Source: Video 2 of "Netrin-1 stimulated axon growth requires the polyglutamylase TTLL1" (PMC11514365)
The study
The authors culture primary cortical neurons from newborn mice (postnatal day 0 to 4), introduce fluorescent reporters by nucleofection, and film the cells about 24 h after plating. They ask how neurons respond to the guidance cue Netrin-1 and whether tubulin polyglutamylation is involved.

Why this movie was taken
The file has no caption and the text does not cite it, so its exact role is uncertain. It shows one field in a single channel with inverted grey levels (darker means brighter fluorescence). The signal is probably either GFP-CSAP, used as a live reporter of polyglutamylated microtubules, or myrTdTomato, a membrane marker used to follow neuron shape and length. The paper measures the soma, the axon and the growth cone at its tip. Whether and when Netrin-1 (500 ng/mL in the paper) was added here, and whether TTLL1, an enzyme that extends glutamate chains on tubulin, was manipulated, is not stated. There are 50 frames; frame interval and scale are not given. The paper's described live imaging used 10 min intervals, which may not apply here.

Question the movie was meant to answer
Do the shape and length of the neuron, or the brightness of the reporter along it, change over time, and if so where?

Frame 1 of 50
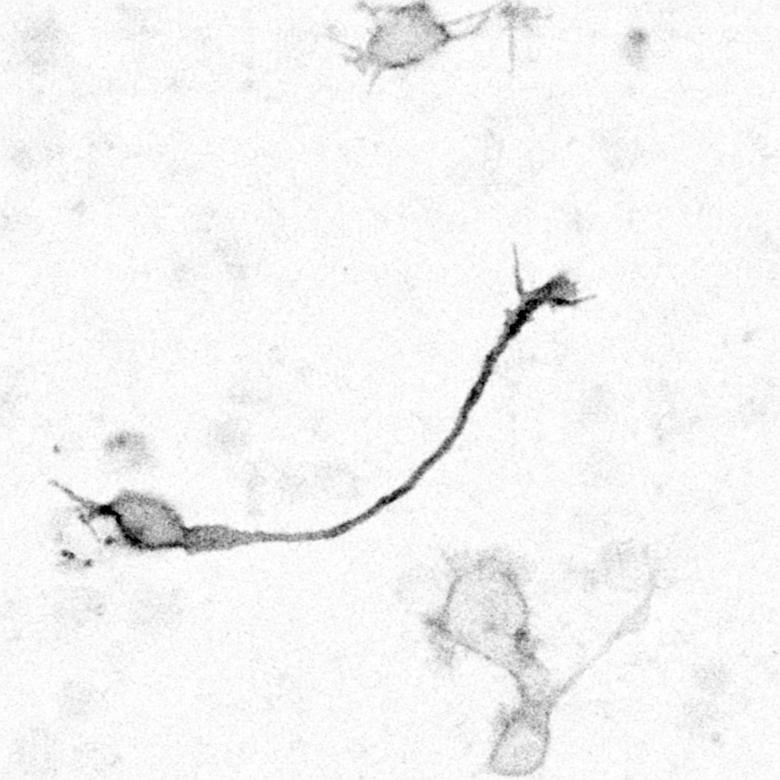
This young cortical neuron has already polarized: its soma has sent out one long axon, tipped by a growth cone, while only short processes leave the opposite side. In axons generally, bundled microtubules support the shaft and carry cargo along it. At the tip, actin drives lamellipodia and filopodia forward, and elongation follows when adhesion holds the new protrusions and microtubules advance into them. Netrin-1, acting through receptors such as DCC, can bias this machinery, and glutamate chains added to tubulin alter how motors, MAPs and severing enzymes bind microtubules. The experiment asks whether axon length, growth cone form or reporter level shifts over time, though Netrin-1 exposure here is unknown.

At the start the growth cone looks engaged in exploration, with a small spread lamella and two thin filopodia pointing in different directions; one frame cannot show whether it is advancing. The reporter is stronger in the distal axon and growth cone neck than in the soma or proximal axon. That could mean more polyglutamylated microtubules, or simply more membrane or thickness. Labelled filopodia, which are usually actin-filled, and outlined somata in the fainter neighbours favour the membrane marker myrTdTomato, but do not settle it. Those neighbours probably express less reporter or lie partly out of focus.

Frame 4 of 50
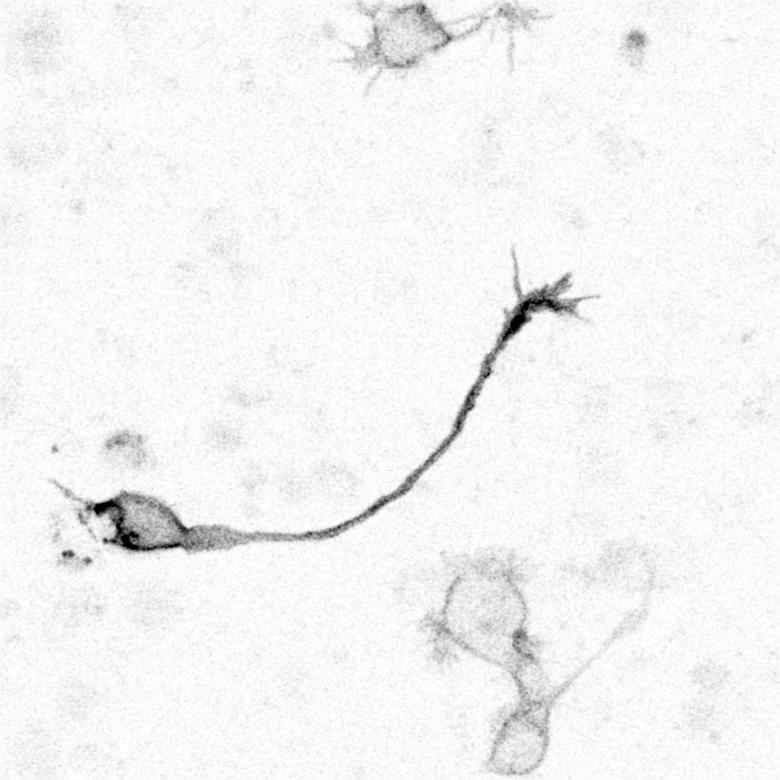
The growth cone is reshaping its leading edge without carrying the axon forward. Its small lamella notches and then splits step by step into several narrow, finger-like protrusions, while the long side filopodium near the neck stays in place and the overall reach of the tip barely changes. Probably the membrane veil between actin bundles is withdrawing, as when branched-actin assembly falls behind retrograde flow, leaving the bundled filopodia exposed. Growth cones commonly make this switch while sampling their surroundings, so it need not be a response to Netrin-1.

Behind the tip, the reporter gathers into a more compact, intense patch at the neck, while the adjoining distal shaft becomes somewhat slimmer and its dense patches shift or fade. Membrane or cytoplasm may be redistributing locally, or the neck may be thickening; a change in polyglutamylation is not required. The proximal axon keeps its course, suggesting a shaft held steady by adhesion and its presumed microtubule bundle.

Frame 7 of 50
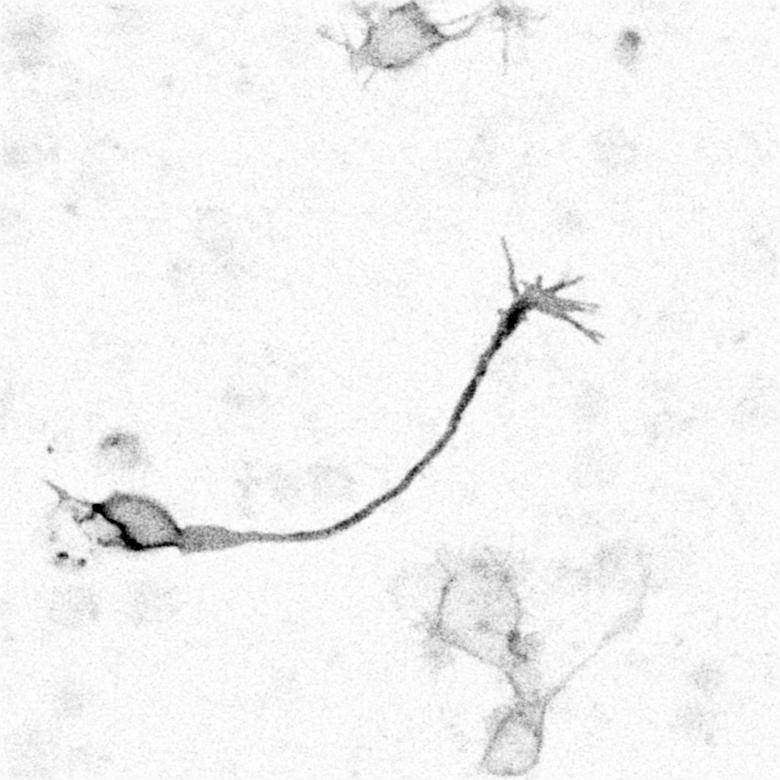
The growth cone is opening out again, so the loss of its veil was a reversible step in exploration rather than the start of collapse. A thin, pale lamella now fills the space between several straight protrusions. On the flank away from the long side filopodium, a new one emerges and lengthens; that older side filopodium also reaches slightly farther. Presumably actin assembly is outpacing retrograde flow again, with bundled filaments ribbing the membrane.

The strong reporter that had reached into the cone as a curved band is now confined mostly to the neck, which has barely moved relative to the soma. The periphery has therefore spread without the axon shaft consolidating behind it. If this is a membrane marker, the paler fan is simply flatter; if CSAP, labelled microtubules may have withdrawn from the cone.

The soma's edge opposite the axon also remodels, its dense folds merging into a continuous rim, so membrane rearrangement is not limited to the axon tip.

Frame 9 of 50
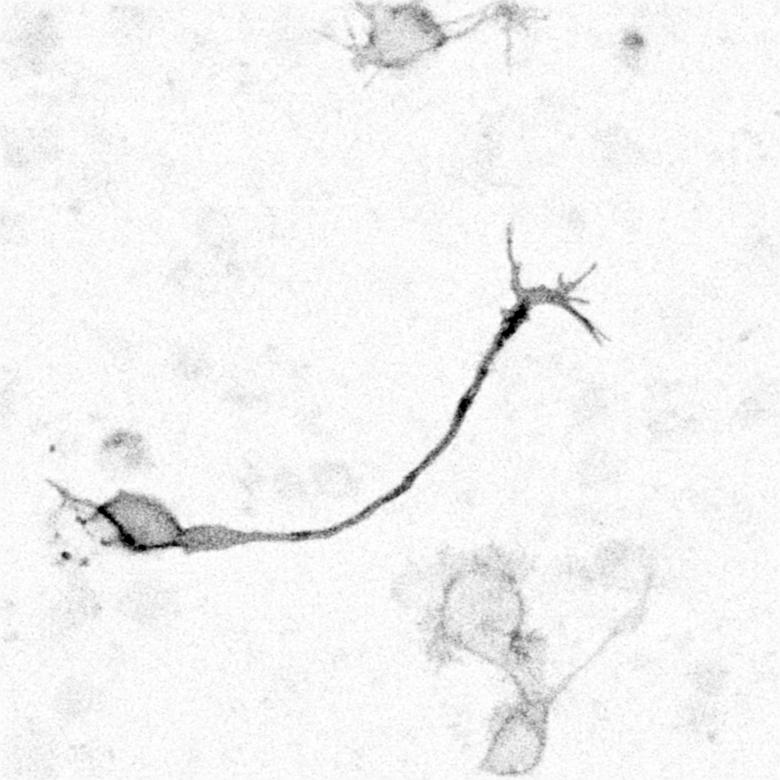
The growth cone is narrowing its exploration: it withdraws the thin lamella between its protrusions but keeps or extends several at the flanks. The broad fan first thins, then shrinks to a narrow arched band. The middle fingers shorten while the long side filopodium and one on the far side of the cone reach farther. The forked protrusion curving off the opposite flank keeps its reach and becomes a denser, cleaner arm. Probably branched actin at the leading edge is again falling behind retrograde flow, while better-adhered or faster-polymerizing bundles persist. Denser signal in the curved arm could reflect membrane gathering into a thicker process; microtubule entry is possible but unproven.

The neck stays put and grows short spikes at its sides, so the axon has still not elongated. In the distal shaft, an elongated dense stretch condenses into a more compact swelling, perhaps pooled membrane or cargo. The spread lamella was thus a brief phase, consistent with cycling protrusion rather than collapse.

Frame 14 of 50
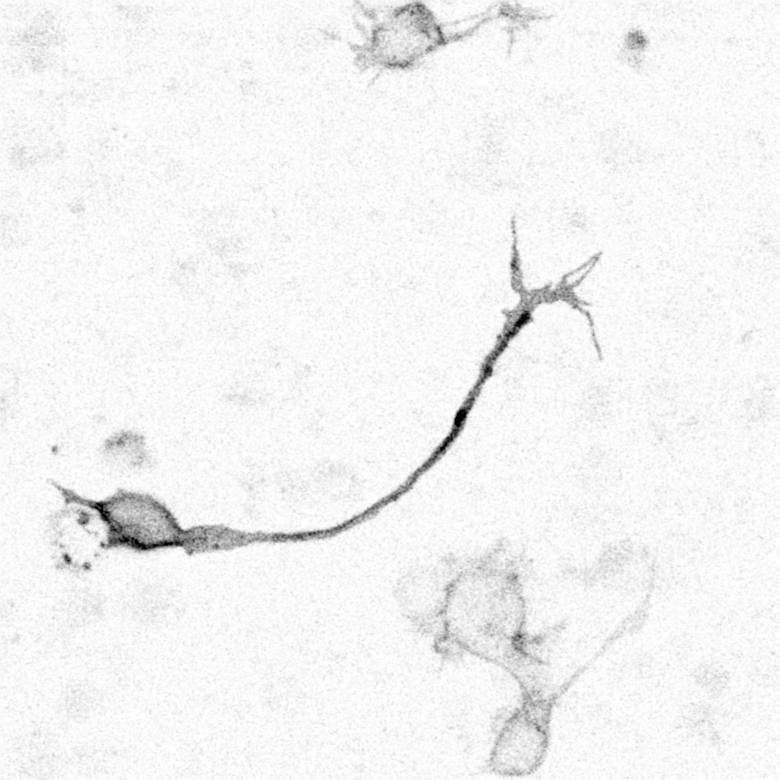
The growth cone keeps testing several directions without committing to one, and the neck stays in place, so the axon has still not lengthened. The long side filopodium broadens at its base into a small web of membrane, and this widening then narrows and shifts outward along the shaft. Probably a local burst of branched actin raised a veil that travelled along the filopodial core. Meanwhile the curved arm on the opposite flank thins, pales and bends back into a fine filament, so its earlier densening was not lasting consolidation. Between them, neighbouring protrusions rearrange into a narrow pair.

The reporter band in the neck slims and most of its side spikes shorten. In the distal shaft, the dense swelling slips slightly toward the soma early, then holds position, more like a pause site or stalled cargo than steady transport. Smoothing of the proximal shaft could reflect local membrane redistribution; no uniform change in polyglutamylation is evident.

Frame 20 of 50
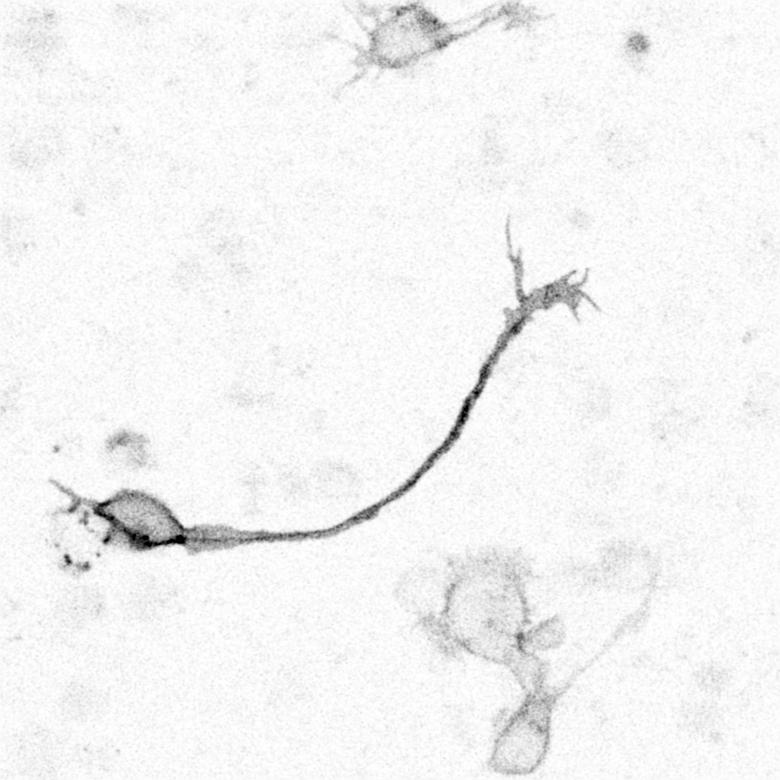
The growth cone is pulling its exploration inward: it first withdraws the long curved filament on its flank, then gathers into a compact palm with short spikes. The filament shortens steadily over the first half of the interval, and the cone afterwards forms a brief looped protrusion and short new spikes around a thicker, denser body. Probably that filament lost adhesion or its actin tip stopped polymerizing, while assembly continued close to the palm. The long side filopodium keeps its full reach but forks partway along, giving a thin, kinked outer tip and a shorter second prong, so retraction is selective rather than a collapse.

Behind it, the dense reporter band in the neck fades late as the palm becomes denser. Membrane or organelles may be moving forward, as in engorgement, although the neck has not advanced. The compact distal swelling also stretches into a longer streak at nearly the same place, which favours a loosening pool of membrane or vesicles over a single stalled cargo. Changes this local and opposing argue against a uniform rise in polyglutamylation.

The soma folds its rear border inward around the punctate body midway, then straightens it again, so this edge is as restless as the cone.

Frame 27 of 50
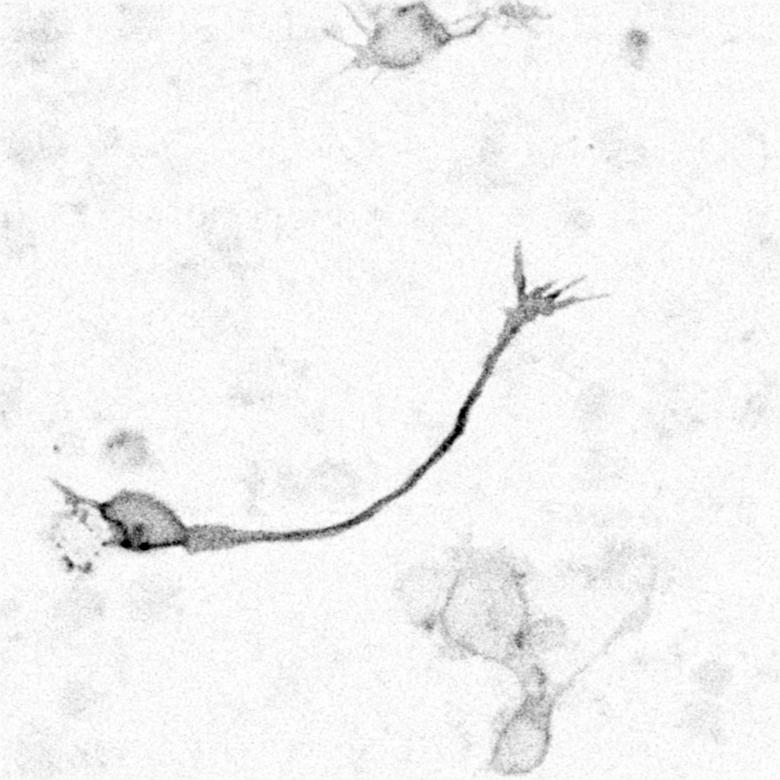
The growth cone is realigning its exploration rather than advancing: it first swings its downward spikes forward into a webbed, forward-facing fan, then opens clefts in that web and shrinks the palm toward the neck, leaving straight, tapered fingers. The longest reaches slightly farther than before. Probably the membrane between actin bundles is withdrawing again as a few bundles persist. The forked side filopodium shortens steadily, losing about a quarter of its length, as its longer prong draws back level with the shorter one and the two merge into a thicker process. The denser palm was therefore transient and did not become new axon, which weakens the earlier engorgement reading.

In the distal shaft, the stretched streak recondenses from its growth-cone end, staying near the bend, then begins to extend toward the soma. The shaft bends more sharply there, perhaps because tension acts across a local adhesion, and a small bulge nearer the soma flattens.

The soma fills out against the punctate body, then folds its border back late in the interval. A thin dense line runs along the flared axon base while the soma is full and fades as it withdraws. A microtubule bundle would lie there, but a ridge of membrane could look the same. Reporter redistribution remains local, without clear axon elongation.

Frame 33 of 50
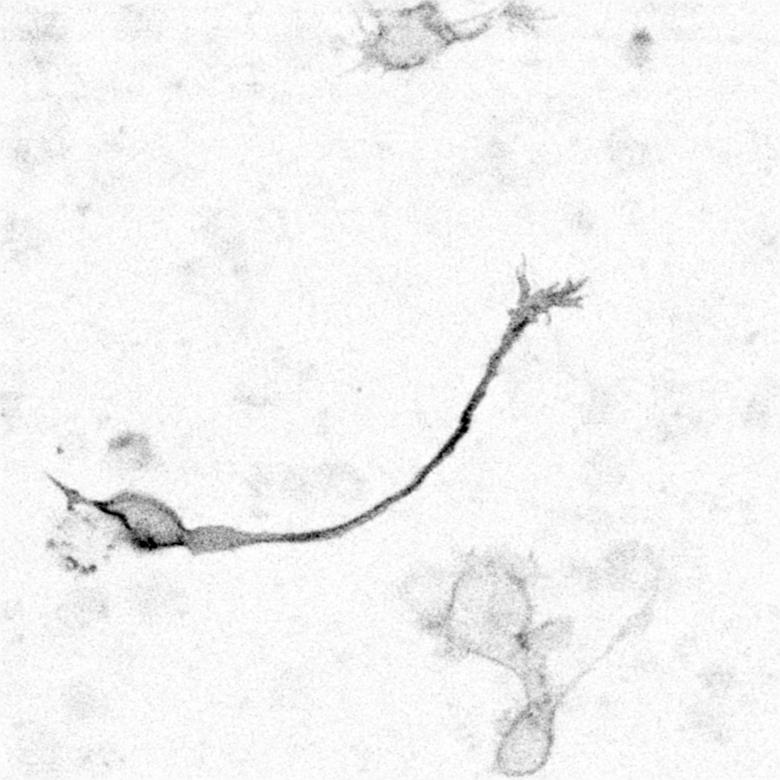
The growth cone is trading long-range probing for a single thicker, forward-facing arm, and it pulls back rather than lengthening the axon. The long straight fingers persist at first. Then, in the second half of the interval, they shorten as the membrane between them fills in, leaving a dense arm fringed with short spikes and small forks; forward reach beyond the neck falls by about a quarter. Probably the filopodial bundles are depolymerizing or being pulled back while branched actin fills the gaps. Microtubule entry into the arm could stabilize it, but is not shown. The side filopodium splits again into two prongs, and one then shrinks, leaving a single thin, kinked tip only a little shorter than before.

Reporter gathers again in the neck just behind the arm. The distal swelling stays at the bend but lengthens well toward the soma, so accumulation remains local to the distal shaft.

At the soma, the border withdraws from the punctate body early, leaving a thin strand between them that looks like a retraction fibre or adhesion. The dense spots along the lower edge merge, and the border becomes a continuous rim, straight at first and then indented, running into the short rear process. This continued membrane remodelling fits a membrane marker better than a microtubule reporter.

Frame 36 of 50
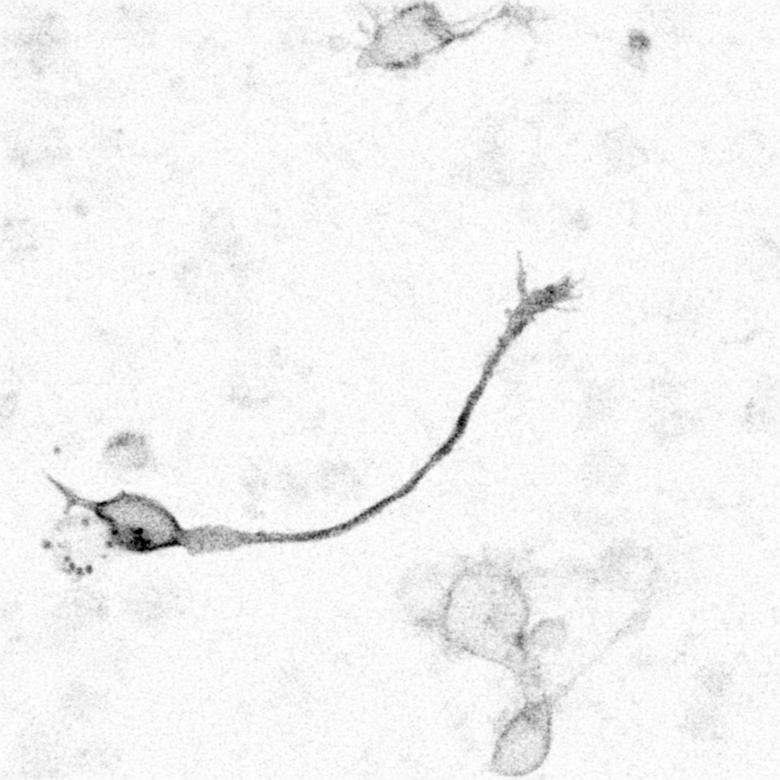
The growth cone is consolidating its forward arm into a compact, dense palm, still without lengthening the axon. The arm's forked outer spikes thin or shorten while its core becomes denser, and the concentrated reporter in the neck disperses late. Membrane or organelles may be shifting from neck to palm, but a similar densening earlier proved transient, so this is not yet evidence of new axon. The side filopodium straightens and keeps its reach, so the cone still holds a second direction.

The distal swelling fades, first along the extension it had sent toward the soma, leaving a shorter, weaker patch at the bend. Pooled membrane or cargo is probably loosening; some dimming could reflect focus.

The soma spreads back over the gap beside the punctate body, and its dense lower edge resolves into distinct round spots inside the outline, clearest in the later half. These could be endosomes or lysosomes collecting internalized membrane marker, which would suit myrTdTomato better than CSAP, though similar spots appeared when this border filled before, so folded surface membrane or overlap with the punctate body remains possible.

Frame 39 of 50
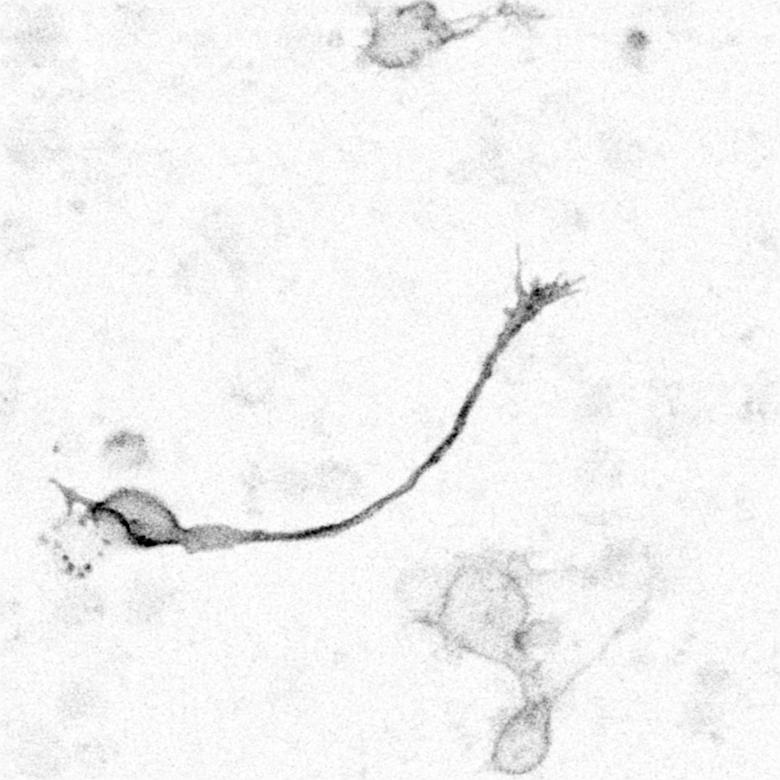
The soma is remodelling its surface where it meets the punctate body, while the growth cone returns to probing and the axon still does not lengthen. Early on, the soma forms a loop of dense membrane near the rear process. The loop then opens into a continuous, inward-curving rim that joins the dense lower edge and leaves a faint pocket facing the punctate body. Probably surface membrane is folding or retracting around a contact with debris or a dying neighbour; engulfment is possible but not shown. Most of the round spots lose their separate identity along this rim, so I now favour folded membrane over endosomes. The outline again suits myrTdTomato.

The growth cone's compact palm separates into short spikes, with one reaching slightly farther forward, while the side filopodium persists. Its consolidation was therefore transient again. In the distal shaft, the reporter spreads somaward past the bend into a longer streak, consistent with loosening membrane or cargo rather than a uniform rise in polyglutamylation.

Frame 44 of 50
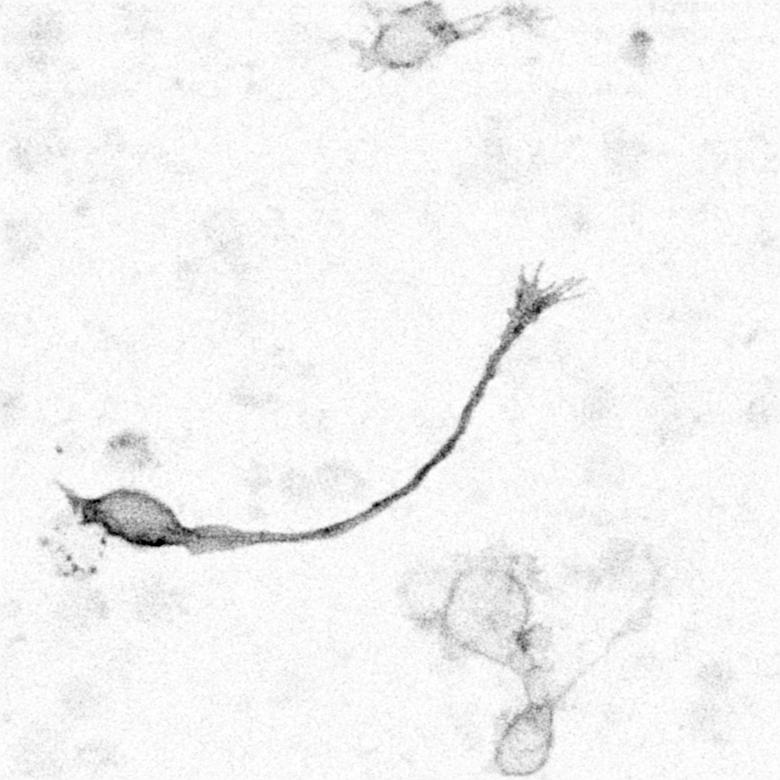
The soma is filling out where it had been indented, while the growth cone spreads its exploration over more, shorter filopodia. The soma's inward-curving rim persists at first, then the pocket closes quickly midway, leaving a fuller spindle shape with a thicker, denser base to the rear process. Probably the membrane fold relaxed or the cell body spread back over the gap. The punctate body remains outside, which weakens engulfment.

At the growth cone, the long side filopodium shortens and new spikes rise beside it, with pale membrane between their bases, as the dense patches in the palm fade. The forward spikes keep roughly the same reach, so the axon still has not lengthened. Presumably actin assembly is being redistributed among several bundles.

In the shaft, the dense reporter finally leaves the bend and reappears about a sixth of the axon's length nearer the soma, with a small bead running ahead of it toward the soma over three successive steps. Retrograde movement of cargo or of a membrane swelling is plausible, though the broader patches could also form locally. The flare beside the soma again shows a thin dense core within paler membrane, as it did when the soma last filled out.

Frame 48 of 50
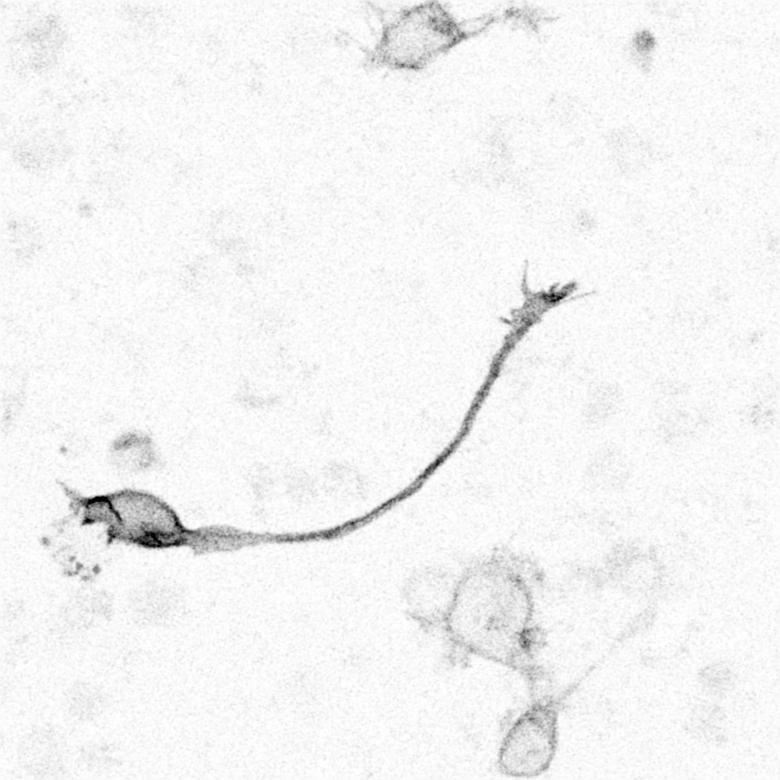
The growth cone is pulling in most of its recently spread filopodia and packing membrane toward its front, still without clear axon elongation. Its fingers remain splayed at first, with dense reporter at the base of the palm. Over the last two frames the dense signal appears nearer the leading edge, while most fingers shorten into stubs, leaving the upright side filopodium and one fine forward filament. The palm behind becomes paler and sprouts short flank spikes. Probably retracting protrusions are folding into a ruffle; vesicles moving forward are also possible, and similar condensations have not lasted.

The soma reopens its pocket beside the punctate body, first as a dense loop, then as an arched, inward-curving rim. The filling I described earlier was therefore temporary, and this border cycles between folded and fuller states.

Along the shaft, the separate patches blend into a smoother profile, so they did not continue as a trackable retrograde cargo stream.

